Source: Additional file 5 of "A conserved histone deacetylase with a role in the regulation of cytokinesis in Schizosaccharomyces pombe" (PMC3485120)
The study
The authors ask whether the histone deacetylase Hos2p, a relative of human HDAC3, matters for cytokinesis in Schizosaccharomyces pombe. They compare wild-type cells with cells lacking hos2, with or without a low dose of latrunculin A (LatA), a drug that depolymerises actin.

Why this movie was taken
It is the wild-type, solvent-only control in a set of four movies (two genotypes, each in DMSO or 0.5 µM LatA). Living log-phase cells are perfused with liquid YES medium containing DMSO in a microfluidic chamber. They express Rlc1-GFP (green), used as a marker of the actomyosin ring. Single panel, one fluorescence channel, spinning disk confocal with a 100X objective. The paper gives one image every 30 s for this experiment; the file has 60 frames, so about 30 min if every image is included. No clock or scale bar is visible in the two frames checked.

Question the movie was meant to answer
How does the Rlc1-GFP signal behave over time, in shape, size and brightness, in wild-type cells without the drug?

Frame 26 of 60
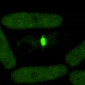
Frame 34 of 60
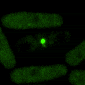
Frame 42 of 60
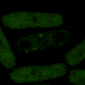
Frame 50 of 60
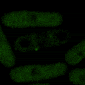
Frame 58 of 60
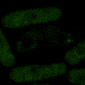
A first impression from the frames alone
The closed ring remnant turns along the cell's long axis, forms two lobes, and its last visible piece sits off-centre, possibly within one daughter. Seen: the focus is elongated in the division plane until about frame 33. By frame 38 it is wider along the cell's long axis, by frame 39 it has two joined lobes on a diagonal, and at frame 41 one small spot with a faint trailing haze lies off-centre toward one daughter and one cell side. It is gone from the middle at frame 42. A remnant simply dissolving in place would shrink without changing axis. Inference: the plug may lose its membrane anchor as the last opening seals, then be drawn off the plane, with most of the residue going to one daughter. Unequal inheritance of ring myosin would matter if repeated. The frames do not show which side of the membrane the spot is on, and saturation hides detail until frame 39.

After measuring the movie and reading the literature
Closed division ring splits into two myosin spots
In one fission yeast cell the leftover myosin of the closed division ring came apart into two small spots and left the centre within about a minute, much as already described for one of the ring's myosins, and nothing here shows that one daughter cell keeps more than the other.

What cannot be tested comes first. There is no membrane marker, no depth, no label separating the two myosin IIs, and no second wild-type closure. The one other movie that reaches closure, hos2-delta in DMSO, does not repeat the event. The split is therefore 1 of 2 closures, and 1 of 1 in untreated wild type.

In this cell the events the first reader listed are in the pixels. The Rlc1-GFP focus is long across the cell until about frame 30, nearly round at 31-35, slightly long along the cell at 36-38 and diagonal at 39. "Turning" overstates frames 36-38, where the change is small and pixels are clipped. Frame 40, missing from the stills, shows two separate spots 4.3 px apart on a diagonal. Frame 41 keeps the lower one; frame 42 has neither. Neighbouring cells do not move to match.

The lower spot lies left of the plane whether that is taken from the earlier ring or from the later gap, by 1.5-3.3 px. The upper, brighter one lies on the plane or just right of it. So part of the remnant leaves the plane, after the remnant divides. A chance patch is unlikely but possible: no other bright spot appears in the cell in frames 20-41, while six detections follow in frames 42-56.

That most residue goes to one daughter is not shown. The brighter spot was not the one that lasted longest, and diffuse left/right signal is 1.48 before and 1.42 after. Against me, later bright patches are 3 left, 1 right and 2 on the plane, the three left ones being about one place. One cell cannot settle it.

The S6 negative is informative: the wild-type pair, injected there at matched blur, gives a two-spot gain of 1.57-5.21, and S6 itself gives 1.04-1.49. It is another genotype, and the margin is small when dim.

The source text found mentions only constriction in about 25 min. Figure 2 shows this cell's off-centre spot at t=20 without remark.

A 2024 paper reports that wild-type Myp2, a myosin II heavy chain carrying Rlc1, extends in any direction late in constriction, then splits into two dynamic spots, one per daughter. Bundles containing Rlc1 are also known to be expelled from contracting rings. The movie fits the first account; that these spots are Myp2 is my inference. The finding is one more example of a known event. Whether one sister's spot regularly outlasts the other needs z-stacks, a membrane marker and many cells.

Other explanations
1. Unequal inheritance, most residue to the left daughter (first reader). FOR: the last central spot is on the left; of 6 bright detections after closure, 3 are clearly left (frames 49, 50, 52, about one place), 1 right (frame 51), 2 on the plane (frames 42, 44). AGAINST: in frame 40 the brighter spot is the upper one, on or just right of the plane; diffuse left/right ratio is 1.48 before and 1.42 after, sd 0.12, a weak test of one spot. One cell cannot decide. About 7%.
2. Fading in place, with tilt or focus change imitating movement. FOR: unknown z; S6 fades in place. AGAINST: neighbours stay put, two spots are resolved, and the lower one is 1.5-3.3 px off every plane estimate. About 10%.
3. The lower spot is an unrelated cortical patch. FOR: patches of peak 83-180 follow closure; the frame 44 patch (180) is nearly as bright as the lower spot in frame 40 (200). AGAINST: none that bright in frames 20-41; frame 39 is already bilobed and joined. About 10%.
4. Myo2-type shedding along the septum. FOR: faint spots beside the focus in frames 33-35. AGAINST: the frame 40 pair lies about 45 deg off the plane. About 8% as the whole account; it may contribute.

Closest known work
Nearest: PMC11433389 (opened, passages). Wild-type fission yeast: at the end of constriction mCherry-Myp2p splits into two dynamic spots, one per daughter; Myo2 and node proteins shed along the septum. Same: two spots from a closed ring, direction not tied to the septum. Differs: Myp2 heavy chain tag instead of Rlc1; one spot per daughter is stated there, not shown here.
PMC5077295 (opened, passages): bundles containing Rlc1 are expelled from contracting rings in S. japonicus and S. pombe. Differs: open rings, mostly S. japonicus or spheroplasts.
PMC4932180 (opened, passages): Rlc1 clusters rotate in fission yeast rings seen end-on. Differs: motion within the ring before closure.
Left as new: nothing beyond one further example with another tag; the longer life of one spot is untested.

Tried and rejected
The moment-based axis at frame 36 (ratio 1.55) was inflated by a separate spot at (36, 40) and was replaced by fits that handle clipping. Drift and duplicate frames were rejected as causes; clipping still limits frames 36-38. I first placed the frame 44 spot right of the plane; against the later gap it is about on the plane (+0.1 by peak, +0.5 by fit, 95% -0.3 to 1.0), so it no longer counts against unequal inheritance. I also withdrew the claim that the lower spot is clearly brighter than all later ones. Diffuse inheritance shows no shift, but one spot would be a small part of that signal.

